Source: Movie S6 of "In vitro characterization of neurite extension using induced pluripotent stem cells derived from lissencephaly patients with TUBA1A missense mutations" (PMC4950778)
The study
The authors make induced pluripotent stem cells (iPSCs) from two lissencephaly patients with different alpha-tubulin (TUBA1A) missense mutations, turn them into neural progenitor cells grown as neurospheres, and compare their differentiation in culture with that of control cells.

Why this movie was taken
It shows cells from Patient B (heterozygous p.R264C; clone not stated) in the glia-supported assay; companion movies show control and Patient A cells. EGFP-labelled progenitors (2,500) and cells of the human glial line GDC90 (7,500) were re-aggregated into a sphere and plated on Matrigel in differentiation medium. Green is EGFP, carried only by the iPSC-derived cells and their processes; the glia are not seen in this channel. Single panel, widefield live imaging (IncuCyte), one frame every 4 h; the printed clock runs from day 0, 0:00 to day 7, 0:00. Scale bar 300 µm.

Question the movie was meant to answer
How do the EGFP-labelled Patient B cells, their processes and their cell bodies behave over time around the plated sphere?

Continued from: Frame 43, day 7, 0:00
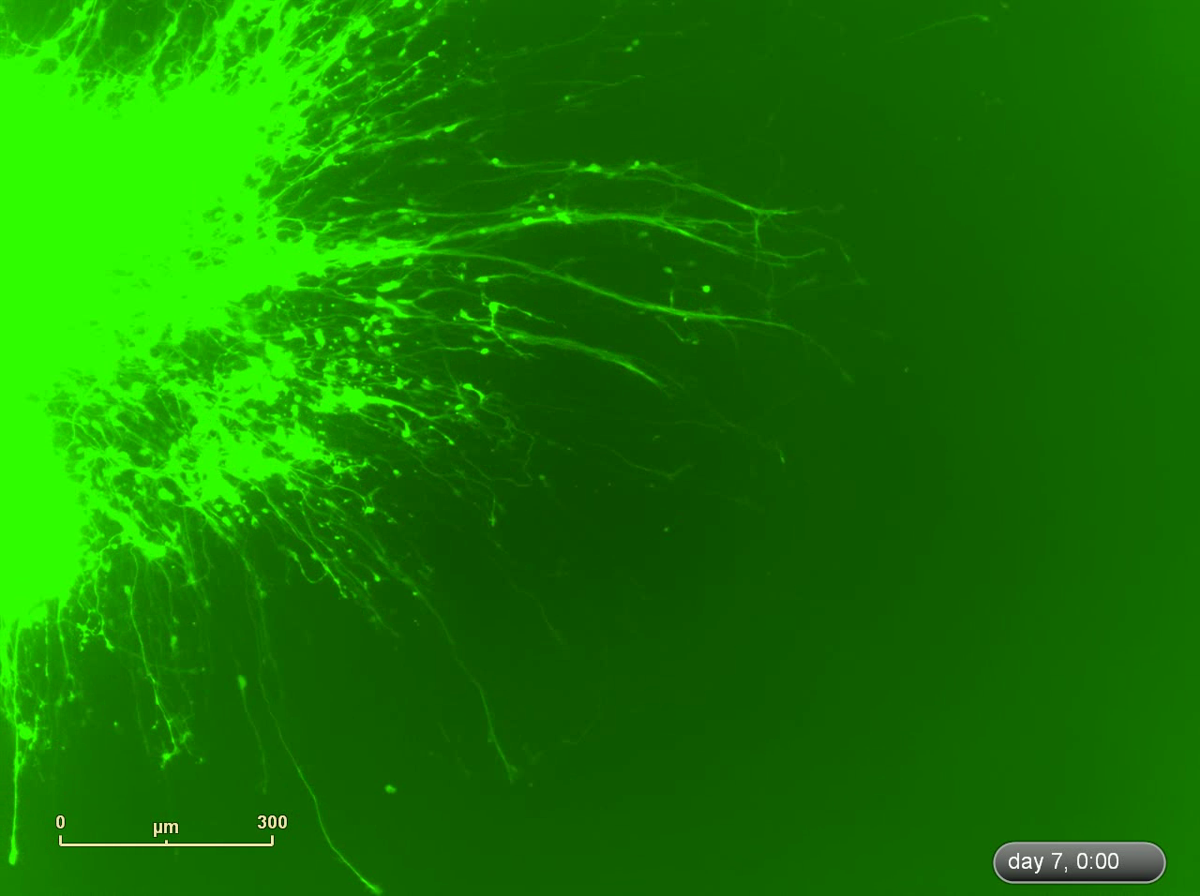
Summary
Patient B progenitors leave a mixed sphere by extending neurites over Matrigel, then moving some cell bodies outward. Actin-driven growth cones normally lead such neurites, while microtubules support shafts and help pull nuclei; unseen glia may provide trophic support or tracks. At day 0 the sphere has only a short fringe. Sustained elongation begins late in the first day, and by day 2 neurites reach about 300 µm beyond the edge while one likely soma migrates behind its leading process. That soma then stalls, while on days 3–4 more somata emerge, often in radial streams, and advance in steps; one bright cell breaks into beads. By day 5 faint neurites reach about 700 µm or more. The day to day 6 brings mainly thickening and turnover, with stalls, withdrawals and another beaded, apparently dying cell. By day 7 open-side cells and processes gather into cables that advance again, while a formerly fast soma has rounded up. The margin loosens into a meshwork, but many labelled cells apparently remain in the saturated core.

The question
Patient B cells extend long, branching neurites that grow, stall, retract and regrow; one gains about 340 µm in 12 h and soon loses nearly half of that. Their somata generally follow later and intermittently: some move forward behind a leading process, while others pause, slip back or disappear. Days 0 and 2 show early outgrowth; days 4 and 5 show separated somata and long processes; day 7 shows bundling and continued elongation alongside a loosened margin. The movie clearly describes these behaviours, but only partly answers the question because core saturation, 4 h sampling and a cropped sphere hide many cells. It shows that R264C does not abolish extension or migration here. In the companion control movie, processes also reach roughly 700–800 µm by day 7, so no gross loss of reach is evident. Whether extension or migration is slower or less stable needs tracked replicate spheres of matched size.

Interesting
First, process maintenance and soma advance can separate: between days 4 and 6 somata stall or slip back while processes persist or are rebuilt. This could mean weak nucleus–microtubule coupling or poor adhesion. The behaviour is fairly clear, the cause uncertain. Image nuclei, centrosomes and microtubules every few minutes in patient, corrected and control cells.

Second, single neurites give way to thick cables by day 7, and several open-side tips end along a similar distal front, with some fibres running across it. The control movie also forms cables and crossing fibres, so bundling is likely but not specific to R264C; a glial boundary is a guess. Label the glia, vary their number, and block neural adhesion molecules.

Third, between days 4 and 7 the margin opens into gaps containing beaded processes and round bodies, and the solidly labelled core loses roughly 10–20% of its visible area. The control's core keeps growing, whereas Patient A's also shrinks, but these are single fields with spheres of different size. Cells may be dispersing, dying or pulling the tissue apart; I am moderately sure of thinning, but not of the mechanism. Combine unsaturated confocal imaging with nuclear tracking, live caspase and membrane-integrity reporters, and contractility inhibition.

